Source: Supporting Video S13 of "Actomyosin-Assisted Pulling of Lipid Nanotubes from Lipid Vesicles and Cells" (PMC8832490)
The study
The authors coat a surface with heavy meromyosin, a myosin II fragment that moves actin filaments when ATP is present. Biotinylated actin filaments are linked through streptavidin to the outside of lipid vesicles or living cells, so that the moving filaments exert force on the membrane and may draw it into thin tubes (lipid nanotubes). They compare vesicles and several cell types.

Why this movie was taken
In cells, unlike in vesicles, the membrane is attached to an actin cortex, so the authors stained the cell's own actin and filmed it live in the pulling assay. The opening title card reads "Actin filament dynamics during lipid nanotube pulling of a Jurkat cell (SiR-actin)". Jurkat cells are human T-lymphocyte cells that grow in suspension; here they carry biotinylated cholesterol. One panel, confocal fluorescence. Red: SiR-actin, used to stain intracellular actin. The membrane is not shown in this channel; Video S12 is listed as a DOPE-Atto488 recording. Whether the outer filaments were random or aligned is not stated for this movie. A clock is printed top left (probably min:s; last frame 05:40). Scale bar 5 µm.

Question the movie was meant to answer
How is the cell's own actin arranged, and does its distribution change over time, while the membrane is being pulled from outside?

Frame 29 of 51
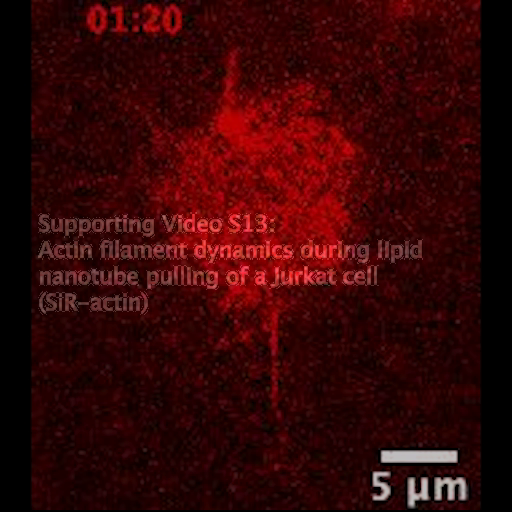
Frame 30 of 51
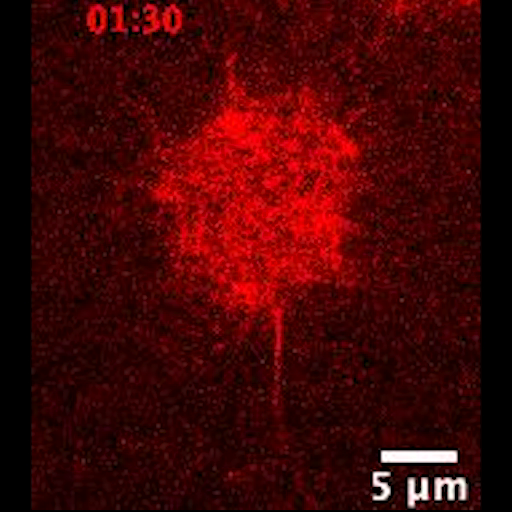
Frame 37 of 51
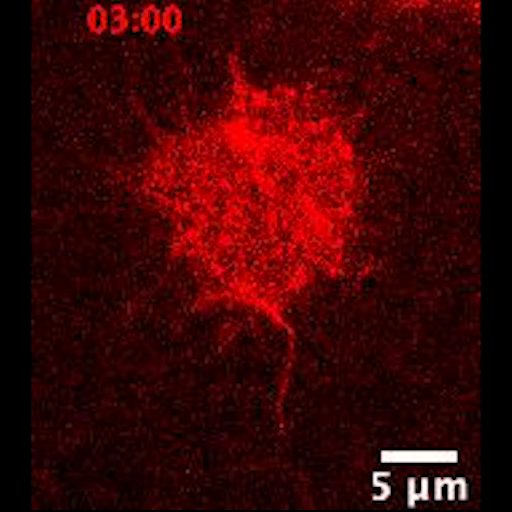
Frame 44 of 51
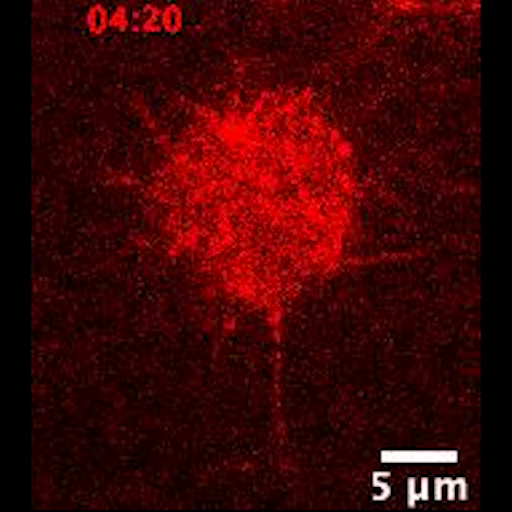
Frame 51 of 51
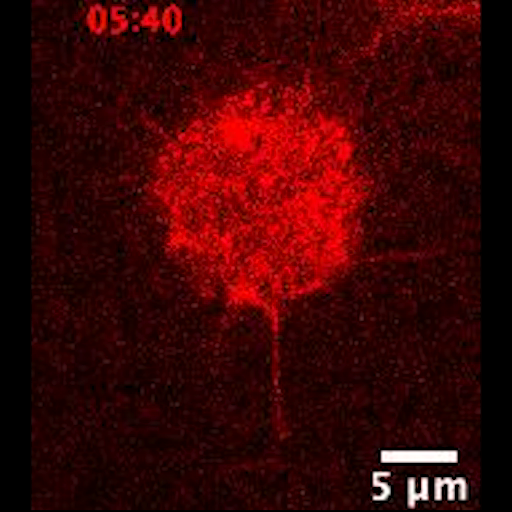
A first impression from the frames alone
A faint distal actin segment is separated from the cell by a gap, where the actin-poor new tube runs. Seen: from about 04:00, and clearly at 04:10-04:40, a thin straight segment of SiR-actin lies far out toward the field edge, with little signal between it and the body. The notes call the new tube nearly actin-free beyond its base, so this needs re-measuring. Inference: an outer filament bundle at the pulled end, a detached intracellular actin piece carried in the tube, or dye on an unrelated surface filament. If it is the pulling bundle, it would be direct evidence of the external motor system at a tube tip. Whether it is collinear with the membrane tube cannot be decided from this channel.

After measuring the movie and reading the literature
Stray actin strand lies beside, not on, tube
In one T cell a faint actin strand near the image edge is real in three clear frames, but the matching membrane movie shows no membrane along it and the new membrane tube running elsewhere, so it is probably an outer filament that picked up the stain rather than actin in or at the tip of the tube.

Two tests matter most and cannot be run: no outer-filament channel was released for this cell, and no other SiR-actin movie exists. What the strand is therefore stays inferred. What it is not can be measured.

The finding was a faint actin segment far from a Jurkat cell, separated by a gap in which a new membrane tube was thought to run. The segment is real in 3 of the 5 reported frames. At 04:10, 04:30 and 04:40 its contrast is 40-47 grey levels, against a maximum of 20.9 in 212 matched background searches. At 04:20 it is just above that maximum and at 04:00 below it. The same window reached 20.4 at two earlier times, so the weaker frames prove little. The gap is present at 04:10 and 04:30 but largely filled at 04:40.

The tube is elsewhere. Video S12 shows the membrane of the same cell on the same clock, registered to within 3 pixels. In 7 of 7 frames the strand lies at least 1.6 µm from any membrane, with membrane signal on it equal to background; the same kind of measurement on the tube gives 33-89. The tube's tip moves by nearly 4 µm while the strand stays in place. The finder's own refuting condition is met: this is not actin carried in the tube, nor a bundle at its tip.

The likeliest reading, inferred, is outer actin on the myosin surface that took up SiR-actin. A second, brighter strand also lies mostly off the membrane at 04:30, making 2 strands in 1 cell. The dye was used at 1 µM and the pulling protocol lists no wash. Several facts go against it. Free filaments glide 0.9-2.0 µm/s, but this strand stays for about 30 s. It is longer than most filaments in S1 by eye, and phalloidin on the outer filaments competes with the dye. It would have to be a stuck or bundled filament; stationary objects are common in S1. Actin from beyond the field edge cannot be excluded.

The paper does not mention the strands and treats SiR-actin as intracellular. Its conclusion that actin occupies only the proximal part of tubes is compatible with the tube measured here. The modest lesson, for this movie only, is that SiR signal should be checked against membrane before it is called intracellular. The left strand, coinciding at 04:40 with a briefly extended tube, is a weak lead: one event, two frames.

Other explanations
1. Pulling bundle at the new tube's tip, about 2%. Against: tip and strand about 4-8 µm apart and not moving together; no membrane within 1.6 µm in 7 of 7 frames.

2. Outer bundle touching the base or side branch of the tube, about 10%. For: in 1 of 3 clear frames (46) red runs back toward (370,178), where the tube starts. Against: not in 43 or 45; weak proximal signal; chance contact.

3. Detached intracellular actin carried in the tube, about 1%. Against: no membrane around it.

4. Actin remnant or process of another cell entering from the field edge, without labelled membrane, about 7%. The strand reaches the edge, so this cannot be excluded; no membrane signal supports it.

5. Noise or imaging artefact, about 5% for the three clear frames. Against: twice the null maximum, three times in the same place, tilted. It remains a fair account of 42 and 49-51, and partly of 44, 47 and 48, because the same window reached 20.4 before the event.

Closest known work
Nearest: PMC8832490 (source; passages, SI and figures opened). Same movie; reports actin only in the proximal part of tubes. My profile of the one new tube agrees in direction (red 2-15 proximally, -7 to +6 distally, 3 frames). Left as new: the off-membrane SiR-positive strands (2 in 1 cell), unmentioned there.

PMC13578904 (passages opened): tubes pulled from axons; actin inside retracts from the far end and forms intensity peaks. Same topic of discontinuous actin in pulled tubes; differs because here no membrane surrounds the strand.

PMC6637207 (passages opened): SiR-actin and phalloidin compete for F-actin. Bears on outer-filament staining; no motility assay.

PMC12684325 (not opened, abstract opening): jasplakinolide-based SiR probe class.

Searches gave no paper on SiR-actin staining outer filaments in a pulling assay; they cover titles and abstracts only.

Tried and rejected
Two full-range registrations failed (a check error; a check no output); replaced by a smaller search on the long tube, vertical shifts in 2-px steps. Strip measurements on the left streak in checks put the line beside it and came out negative; superseded by a fitted line. The first null (frames 36-41 only, 6.3-13.9) was too kind; the wider null (212 windows plus frames 30-35 of the same window) leaves only 43, 45 and 46 clear. Channel delay as the cause of separation was rejected: in frames 41-51 the tube was never near the distal segment. Tube-tip bundle and actin inside the tube were rejected.

